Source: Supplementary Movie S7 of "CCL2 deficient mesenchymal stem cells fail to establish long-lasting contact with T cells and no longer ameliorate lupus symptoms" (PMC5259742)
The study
The authors test how MSCs act on T cells from lupus-prone MRL.Fas lpr mice. They use transfer into mice, co-culture and time-lapse imaging, and compare control MSCs with MSCs in which a chemokine has been knocked down or deleted.

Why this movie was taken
It is a control movie from the contact-imaging experiment, with mouse bone marrow MSCs that have no chemokine knockdown. MSCs were labelled with CMTMR (red) and splenic MRL.Fas lpr T cells with CFSE (green), then mixed at about 1 MSC to 10 T cells in one dish and left for 1 h under the microscope before filming. Phase contrast, green and red channels are overlaid in a single panel. The lines are computer-generated cell tracks (Imaris), already drawn over the images from the first frame; the paper gives no key to the track colours. One image every 2 min for 6 h; the printed clock runs from 0 to 6 h. Scale bar 70 µm.

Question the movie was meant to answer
When T cells and MSCs are placed close together, how does each cell type move, and do they touch, how often and for how long?

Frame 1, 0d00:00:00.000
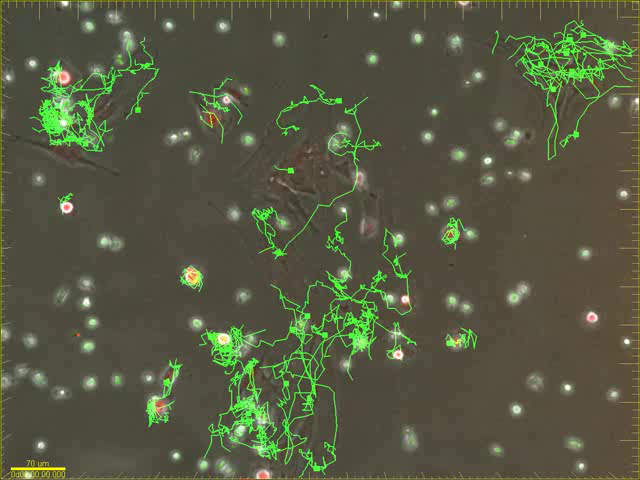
This co-culture pairs mouse bone marrow MSCs, marked by CMTMR, with CFSE-labelled splenic T cells from MRL.Fas lpr mice, whose defective Fas death receptor lets autoreactive lymphocytes accumulate. In other work, mouse MSCs restrain T cells largely through short-lived or local signals such as nitric oxide and prostaglandin E2, so suppression works best at close range, and chemokines from the MSC can bring T cells within reach. These control MSCs have no chemokine knockdown, so the movie should show how often T cells approach, touch and stay.

After the hour of settling, the MSCs are in mixed states. Several have adhered and flattened into broad or spindle-shaped cells, their CMTMR faint because the cytoplasm is thin. Others are still compact and bright, probably poorly attached, or possibly rounding up or dying. The T cells are small, mostly round and scattered singly or in pairs; many lie far from any MSC, while a few already sit on or beside one, though overlap alone does not prove adhesion.

The tracks, drawn in advance, summarise later movement: dense tangles around several MSCs suggest confined, repeated wandering there, while a few long paths suggest travel. Many T cells carry no track, so this may be a selected subset.

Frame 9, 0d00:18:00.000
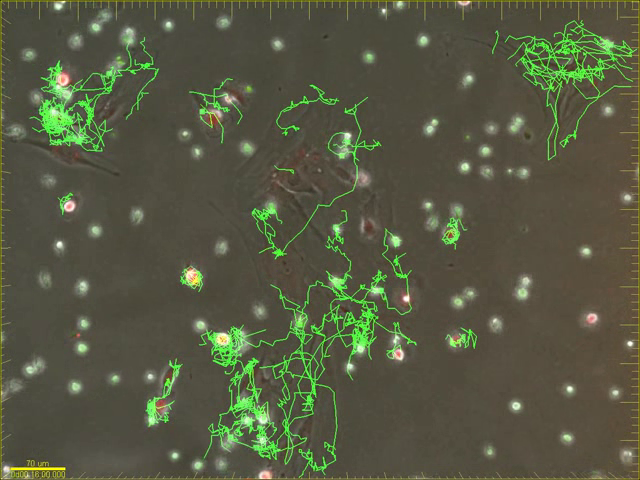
Over these first 16 minutes of the printed clock the MSCs act as nearly fixed landmarks and the T cells do most of the moving. The spread MSCs keep their positions, presumably anchored by matrix adhesions, and most compact ones also stay put. One compact MSC in the upper left group loses brightness and looks broader, possibly because it is flattening onto the dish.

T cells near MSCs mostly change place locally. At the lower-left pair of linked MSCs, one tracked T cell starts at the upper border of the lower cell, slides down its left side and rounds its lower end without leaving, so this contact has lasted the whole interval. Beside a small compact MSC right of centre, another T cell slips from its flank to its upper side. Both resemble crawling on loose, renewable adhesions more than a locked synapse.

Many T cells away from MSCs also shift by a cell diameter or two, in different directions, and stay round. That fits passive jostling of weakly attached cells or slow random migration. No general convergence on MSCs is evident, so chemokine-guided attraction is not yet demonstrated.

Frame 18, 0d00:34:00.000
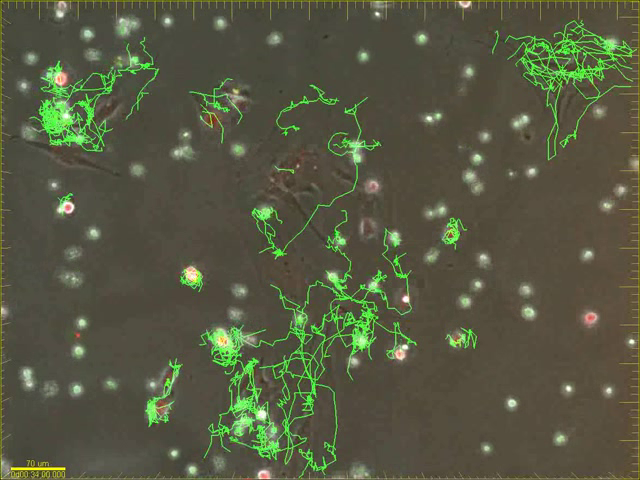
T cells differ widely in how long they stay with an MSC. At the small compact MSC right of centre, a T cell comes in from its left side, lies against its lower-left edge at about 24 to 28 minutes, then moves off, and the T cell earlier on its upper side has also drifted away. That looks like touch-and-go scanning or chance collision. By contrast, the T cell at the lower-left MSC pair is still circling the same MSC after 34 minutes, and at the isolated compact MSC in the left group a T cell arrives from below at about 28 minutes and slides along its left border. Renewable adhesion can therefore hold a T cell that keeps crawling.

In open ground, one T cell appears to cover roughly 80 µm while its neighbours shift otherwise, which argues for crawling over uniform flow; it does not approach an MSC.

At the dark spindle-shaped MSC in the upper left group, a small, intensely CFSE-labelled body moves onto the cell between about 28 and 34 minutes and then overlaps its CMTMR signal. It may be T cell debris being bound or taken up, though overlap cannot show that it is inside. Spread MSCs remain anchored.

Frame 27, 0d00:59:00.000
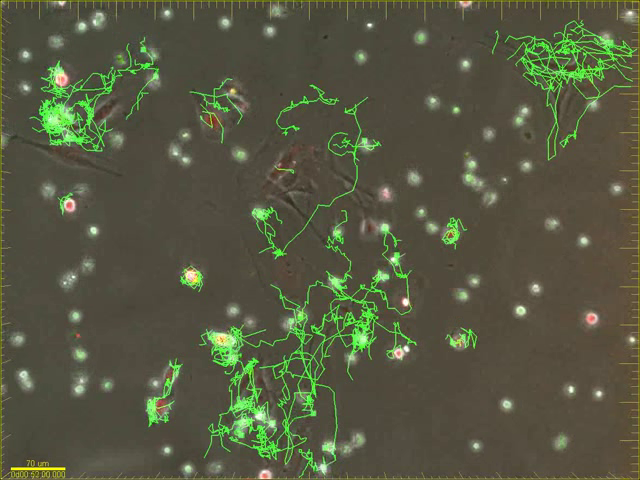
T cells now show both arrivals at MSCs and crossings that ignore them, fitting active searching without a shared direction. By the printed clock (about 52 minutes), one T cell has edged some 15 µm to a faint, compact MSC beside the large central one and stayed at its border for roughly 8 minutes. Adhesion may be holding it, though a synapse cannot be inferred. The T cell sliding along the isolated compact MSC in the left group leaves by about 50 minutes, a visit of roughly 20 minutes, while the one at the lower-left MSC pair is still circling.

A second T cell elongates, crosses about 45 µm of open ground and slows just below the pair formed beside the central MSC. A third travels roughly 80 µm past the small compact MSC right of centre and ends near other T cells. Its steady 4 to 5 µm/min and changing outline favour crawling, probably driven by actomyosin. One of two paired T cells separates and approaches the same MSC, without clear contact yet.

Spread MSCs remain anchored, but another compact CMTMR-labelled cell creeps nearly 20 µm, so weak attachment or slow migration still allows some MSC movement.

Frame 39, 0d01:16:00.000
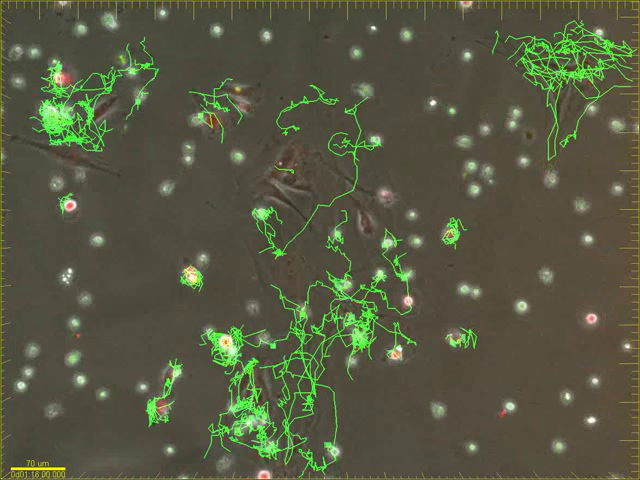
T cells combine brief touches with at least one contact that has lasted over an hour. At the lower-left MSC pair, the T cell that has circled the lower MSC since the start crawls across the link between the two cells at about 54 to 62 minutes and settles along the side and tip of the upper, spindle-shaped one, where it remains at 76 minutes. It moves from MSC to MSC without leaving their surfaces, which fits migration along an adhesive stromal track.

Elsewhere contact is short. A T cell near the large central MSC stretches out and lies against a pale, compact CMTMR-labelled cell at about 60 minutes. By 64 minutes it has parted, and it then covers roughly 100 µm, peaking near 10 µm/min. Such bursts after a stop fit amoeboid crawling, probably powered by actin and myosin. The T cell earlier approaching the small compact MSC has backed away, and the one beside the faint compact MSC leaves after about 20 minutes and settles some 20 µm off.

That faint MSC meanwhile lengthens into a spindle, suggesting renewed spreading, while the broad MSCs remain anchored with several T cells still over them.

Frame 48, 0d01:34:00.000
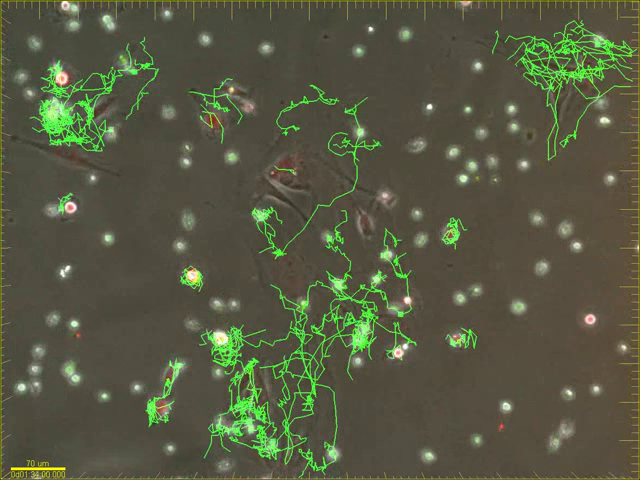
A T cell makes another transient contact with an MSC here and then keeps moving. Below and right of the centre, it crawls roughly 25 µm to a small, bright, compact CMTMR-labelled cell and reaches it at about 1 h 22 min. It then works around that cell's edge to the far side and by 1 h 34 min is extending away from it, after roughly 10 minutes alongside. This sliding suggests adhesion that is continually renewed, perhaps through integrins; a stable synapse would normally arrest it. The CMTMR-labelled cell barely moves, so the T cell drives the encounter.

Two other contacts persist. At the isolated compact MSC in the left group, a second visitor reaches the left border at about 1 h 22 min and is still there at 1 h 34 min. At the lower-left MSC pair, the T cell present since the start remains along the upper spindle and its tip, so crawling and prolonged retention are compatible.

Elsewhere, the T cell that had slowed below the spread MSC at upper right travels about 65 µm away from it, weakening the idea of guided approach. Two T cells right of the large central MSC cover about 50 µm each in different directions, as expected for unshared searching. The spread MSCs remain anchored.

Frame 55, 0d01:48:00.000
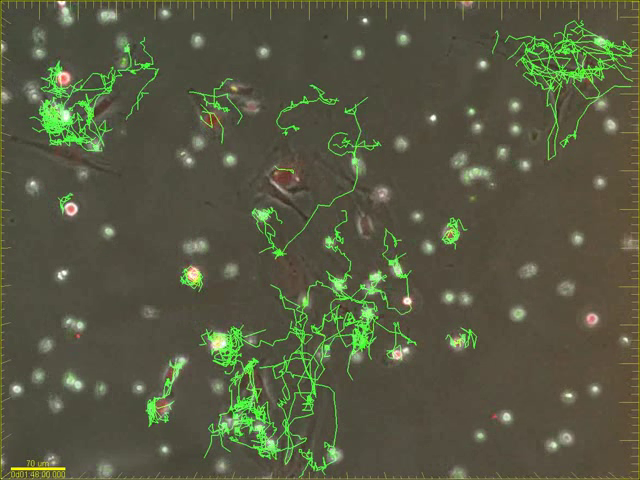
The clearest new contacts are between T cells, away from any MSC. In the open ground above and right of the compact MSC right of centre, separate T cells converge from about 1 h 38 min and form a tight row by 1 h 46 min. Their differing directions argue against simple flow. Activated T cells can cluster through LFA-1 and ICAM-1 in other work, but chance meeting is possible here. Another T cell seems to crawl nearly 100 µm up to this area at about 7 µm/min, brushes a stationary T cell at about 1 h 44 min and carries on, so these contacts need not arrest movement either.

The T cell that was leaving the bright compact CMTMR-labelled cell does detach, travelling about 45 µm to lie near another T cell, which confirms a transient visit. A different T cell stretches out and closes about 20 µm toward the same cell without reaching it. The spread MSCs stay anchored.

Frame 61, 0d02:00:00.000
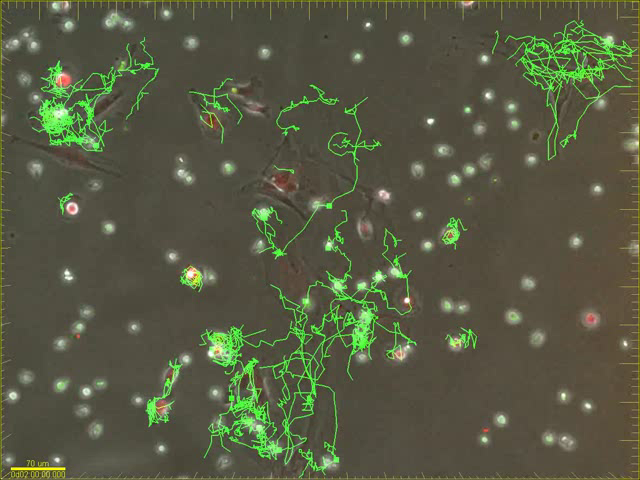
A T cell now ends the longest MSC contact so far. At the lower-left MSC pair, the tracked T cell that has crawled over both cells since the start moves beyond the tip of the upper spindle at about 1 h 50 min and is clearly separate by 1 h 54 min. Nearly two hours of mobile contact implies adhesion that renews as the cell travels, then fails, rather than an arrested synapse.

The tight T-cell group in open ground does not last. After 1 h 48 min that row loosens, and by 2 h its members sit roughly 20 µm apart. The grouping was therefore probably a passing encounter, which weakens the earlier suggestion of LFA-1-mediated clustering.

One T cell beside the large central MSC crawls about 70 µm in 12 minutes, first down its right side and then back across toward its lower border. That speed, near 6 µm/min, fits amoeboid migration. The turn may reflect grip on the MSC's thin margins, but chance would look the same, and the overlay cannot separate crawling on the cell from crawling beside it. Most MSCs hold position, so T cells still set the rate of encounters.

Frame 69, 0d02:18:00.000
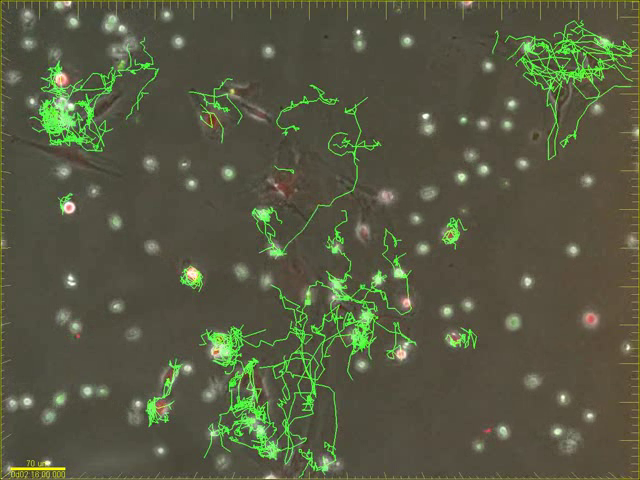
T cell encounters differ between MSCs. At the bright compact CMTMR-labelled cell left of centre, a T cell lying alongside works around to its lower right by about 2 h 4 min, separates by 2 h 6 min and ends roughly 60 µm away. The MSC stays put, so the T cell breaks the contact, probably because turnover of its adhesions outpaces their strengthening.

At the bright compact MSC beside the lower-central spread cells, several T cells remain close while the MSC itself slides roughly 25 µm over about half an hour. Here the stromal cell also moves, and the T cells stay with it; their pushing could help, but weak MSC attachment or its own migration is as likely.

The T cell at the lower border of the large central MSC crawls on for about 90 µm in 10 minutes. At 2 h 8 to 2 h 10 min it meets a second T cell coming from the left. By the end one has stopped there while the other lies about 35 µm away, though their identities are hard to follow through the overlap. The pause could reflect grip on the MSC margin or simply a normal stop.

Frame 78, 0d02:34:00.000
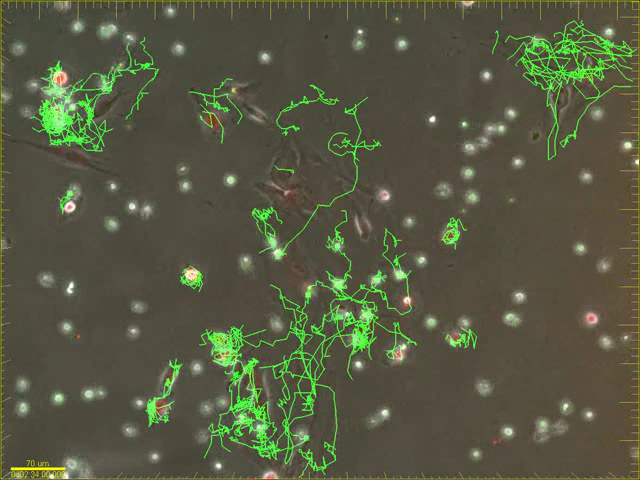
A T cell makes a new, slow approach to an MSC here. In the left group, it drifts and crawls about 25 µm down to the isolated, bright, compact CMTMR-labelled cell, reaches its upper border by about 2 h 28 min and is still there at 2 h 34 min. The MSC barely moves, so the T cell again brings the two together. This is at least the third visit this MSC has received, after ones beginning at about 28 minutes and 1 h 22 min that each lasted roughly 20 minutes, so it is met about once an hour. That spacing could arise from random searching alone.

T cells also pair without an MSC. In open ground right of that contact, two approach from opposite sides, covering roughly 45 and 60 µm, and finish about 20 µm apart. Opposed paths rule out uniform flow, but mutual attraction or chance could each explain the meeting. Beside the large central MSC, another T cell moves about 40 µm down to a second, nearly stationary one; at about 2.5 µm/min, it is slower than the earlier bursts, perhaps because of more grip or weaker propulsion.

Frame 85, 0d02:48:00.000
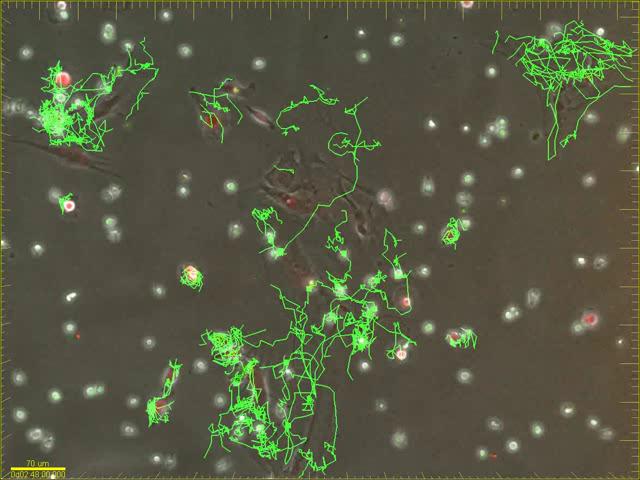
The T cell at the isolated compact MSC in the left group does not settle into a fixed contact. By 2 h 48 min it lies at or just off the MSC's upper-left border after about 20 minutes there, while the MSC has hardly moved. A sliding contact that is now loosening fits renewable adhesion better than an arrested synapse.

The bright compact MSC beside the lower-central spread cells, which had been sliding, now loses its bright rounded outline after about 2 h 34 min and its CMTMR becomes diffuse. It is probably flattening onto the dish, with tracked T cells still around and over it, so spreading does not dislodge them.

Two T cells also meet away from MSCs. Just below and right of the isolated MSC, one crawls about 40 µm to a nearly stationary partner, meets it by about 2 h 44 min, then works around to its lower side. The mobile cell evidently keeps exploring, though four minutes says little about bond strength.

The upper-right MSC and the spindle right of the large central MSC look broader and less phase-bright, probably from further flattening, although focus may contribute.

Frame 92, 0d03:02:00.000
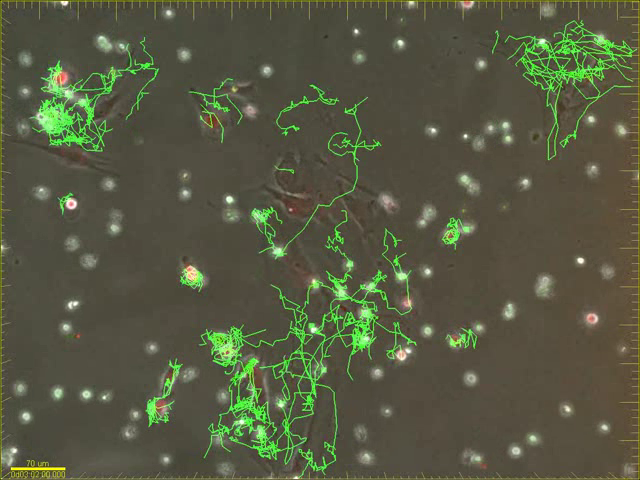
A T cell reaches another MSC here. It moves about 45 µm to the bright compact CMTMR-labelled cell left of centre, reaches its lower border by about 2 h 58 min and lies at its lower right by 3 h 2 min, so contact again slides. By about 2 h 56 min that MSC has pushed a phase-dark protrusion from its opposite side. It made similar short-lived protrusions at about 12 min and 2 h 24 min with no T cell alongside, so this is probably its own intermittent probing and not a response to contact.

In the left group, the T cell that was loosening from the isolated compact MSC is clearly separate by 2 h 52 min, a visit of a little over 20 minutes. The T-cell pair nearby also splits: the mobile cell leaves, covering about 45 µm, and another T cell comes down to the partner that stayed, as expected for serial, short-lived encounters.

Up and left of the large central MSC, a small spindle-shaped MSC shortens and rounds, probably by losing adhesion, although division or injury could look similar.

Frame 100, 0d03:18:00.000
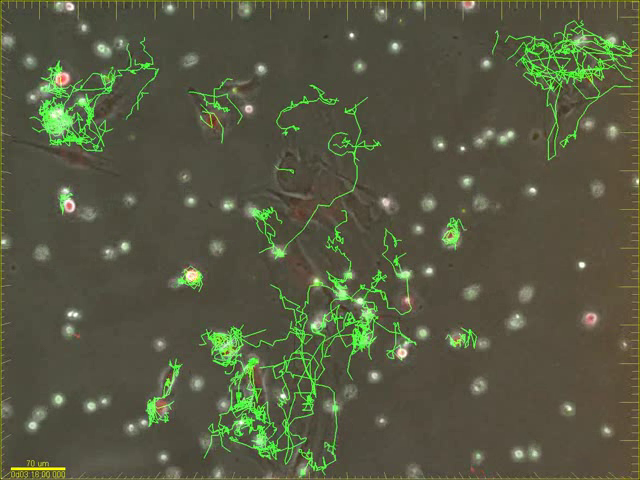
T cells now hold on to three compact MSCs at once. At the bright compact CMTMR-labelled cell left of centre, the T cell that arrived at about 2 h 58 min stays: it passes the upper right at about 3 h 10 min, crosses the top and bulges from the left at 3 h 16 to 3 h 18 min. It has circled most of the MSC in 20 minutes, so adhesion holds it while its crawling machinery keeps running.

At the compact MSC right of centre, a T cell that had waited a short distance to the upper right closes in from about 3 h 2 min, arcs over the top and is against the MSC by about 3 h 12 min. In the left group, another moves about 25 µm to the isolated compact MSC, reaches its left border by about 3 h 8 min and works around to the top by 3 h 18 min. A second T cell approaches from the right but has not clearly touched.

None of these T cells is arrested, which argues against a classical synapse, yet retention on the MSC surface is evident. The MSCs barely move.

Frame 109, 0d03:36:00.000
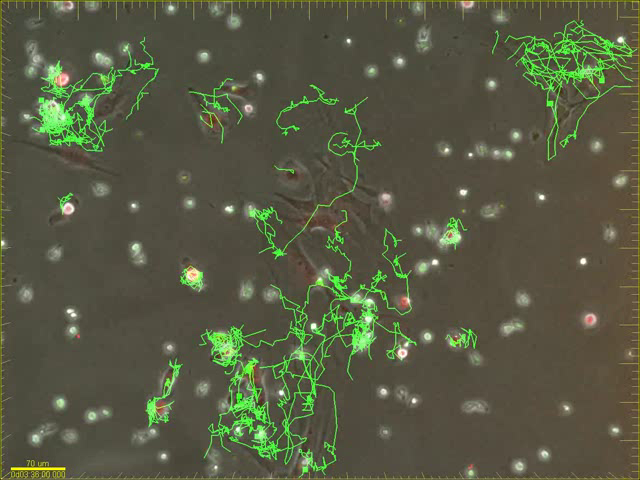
T cells stay on two compact MSCs while others move past. At the bright compact CMTMR-labelled cell left of centre, the resident T cell keeps circling: it shows at the lower left at about 3 h 20 min, the top at 3 h 26 to 3 h 28 min and the right side at 3 h 34 min, so contact now exceeds half an hour. At the compact MSC right of centre, the T cell that arrived at about 3 h 12 min is still sliding along the right and lower borders; a second T cell brushes the lower left at 3 h 36 min.

Other contacts end. One T cell leaves the left side of the large central MSC after about 3 h 24 min, and another crawls about 80 µm up over or beside the long lower-central spread MSC near 5 µm/min. The visitor to the isolated compact MSC leaves by about 3 h 26 min; that MSC then extends phase-dark processes, probably early spreading that may yet reverse.

T cells in open ground begin to share a heading, unlike earlier. A slow current acting on loosely attached cells could do this, so motion there is no longer clear evidence of crawling.

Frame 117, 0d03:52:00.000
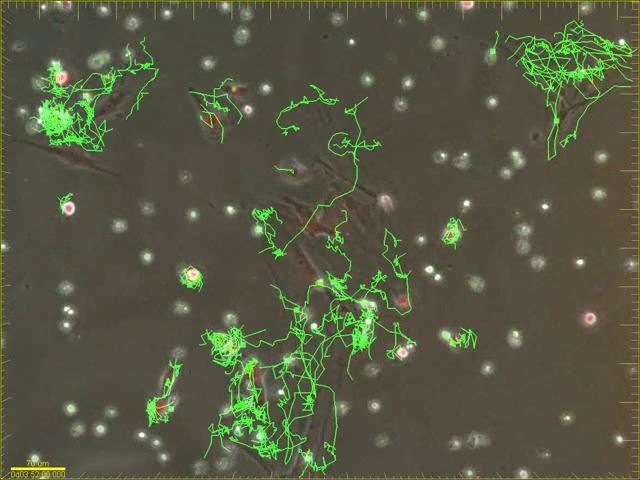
Loose T cells now move as a group while T cells on MSCs hold. In open ground, the moving T cells line up on one common heading, with a net shift of about 7 µm per 10 min; in the first hours their headings cancelled out. The MSCs do not shift, so the stage is steady, and the movement does not converge on MSCs. Slow flow or tilt carrying weakly attached cells is the likeliest cause. T cells over the lower-central spread MSCs show no net shift, as expected if MSC adhesion resists the drift.

The T cell on the bright compact CMTMR-labelled cell left of centre is still circling after nearly an hour, and the one on the compact MSC right of centre stays too, while the T cell that had brushed its lower-left edge travels on about 90 µm in 16 minutes.

A new contact forms on the small CMTMR-labelled cell below that MSC: a T cell from its left stretches out, reaches its left border by about 3 h 44 min and remains there at 3 h 52 min. At the lower-left MSC pair, a T cell reaches the lower MSC by 3 h 52 min. The isolated compact MSC has withdrawn its phase-dark extensions, so that spreading was not sustained.

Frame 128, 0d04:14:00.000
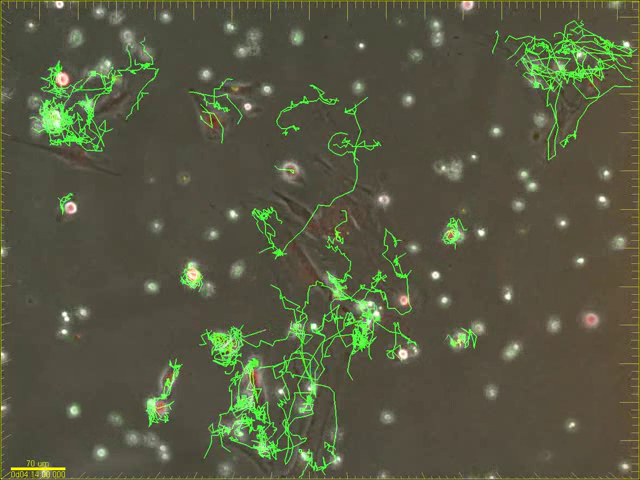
T cells remain on MSCs for long periods while one MSC abruptly rounds. At the bright compact CMTMR-labelled cell left of centre, the resident T cell has now been in contact for over an hour, and a second T cell joins from the left at about 4 h 8 to 4 h 10 min; by 4 h 12 min the two sit on opposite sides. The T cell at the small CMTMR-labelled cell on the right has left its left border only to slide over the lower side, so contact continues past 30 minutes. The T cell on the compact MSC right of centre also keeps circling, and T cells are sliding over the lower-left MSC pair. Retention by mobile adhesion fits all of these better than a synapse.

Around the upper-right spread MSC, T cells become more numerous, from one or two at 3 h 40 min to about four. The shared drift of loose T cells could deliver them and adhesion retain them; attraction is not needed.

Up and left of the large central MSC, a faint spread MSC contracts and is round and bright by 4 h 14 min. Entry into mitosis or lost adhesion is likely, though injury remains possible.

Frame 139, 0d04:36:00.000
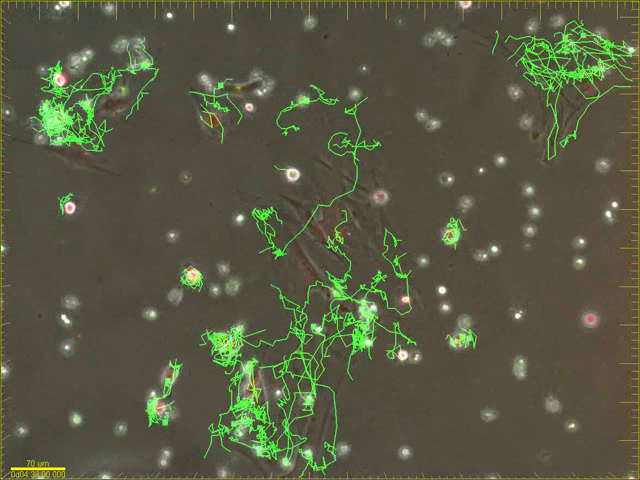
One long MSC contact ends while T cells gather elsewhere. At the bright compact CMTMR-labelled cell left of centre, two T cells share the surface until one leaves over the top at about 4 h 24 min and the other from the lower left at about 4 h 34 min. Their identities may swap, but at least one T cell was attached for roughly 95 minutes without arresting. The compact MSC right of centre and the small one below it keep their T cells.

Several T cells collect near the right end of a small, dark, spindle-shaped MSC up and left of the large central one, forming a loose row by 4 h 28 min that is still there at 4 h 36 min, with others at its left end. The MSC hardly moves. Loose T cells across the field still drift in one direction, so delivery by drift followed by adhesion to the MSC or to each other is a simple explanation; local chemokine remains possible.

The MSC that had rounded stays a large ring until 4 h 32 min, then abruptly becomes small and bright. Mitosis, detachment or injury could explain this; no daughter cells appear yet.

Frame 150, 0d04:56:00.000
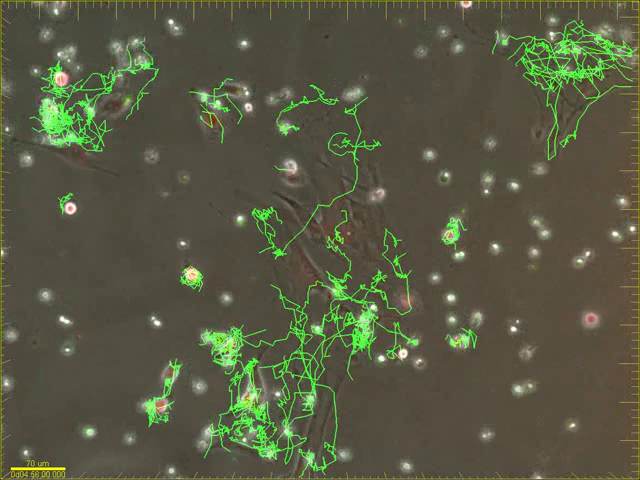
A T cell ends nearly two hours on an MSC. At the compact MSC right of centre, the T cell that arrived at about 3 h 10 min emerges from the lower border at about 4 h 54 min and is free by 4 h 58 min, while another pale body stays near the top. At the small CMTMR-labelled cell below, a T cell that had been sliding there since about 3 h 44 min, if it is one cell, shifts to the upper right and separates by about 5 h.

The gathering at the dark spindle-shaped MSC thins only in part. Most of the row at its right end moves off, but two T cells settle between this MSC and the broad one beneath it, and a small bright one stays at the right end, so retention varies between cells. Another runs roughly 140 µm between MSCs at about 7 µm/min; it follows the heading that loose T cells share, so drift may add to its crawling.

The rounded MSC up and left of the large central one elongates from about 4 h 48 min, and by 4 h 54 min a darker, broadening body lies beside the bright one. Division is probable, with one daughter starting to spread, though an injured cell shedding material is not excluded.

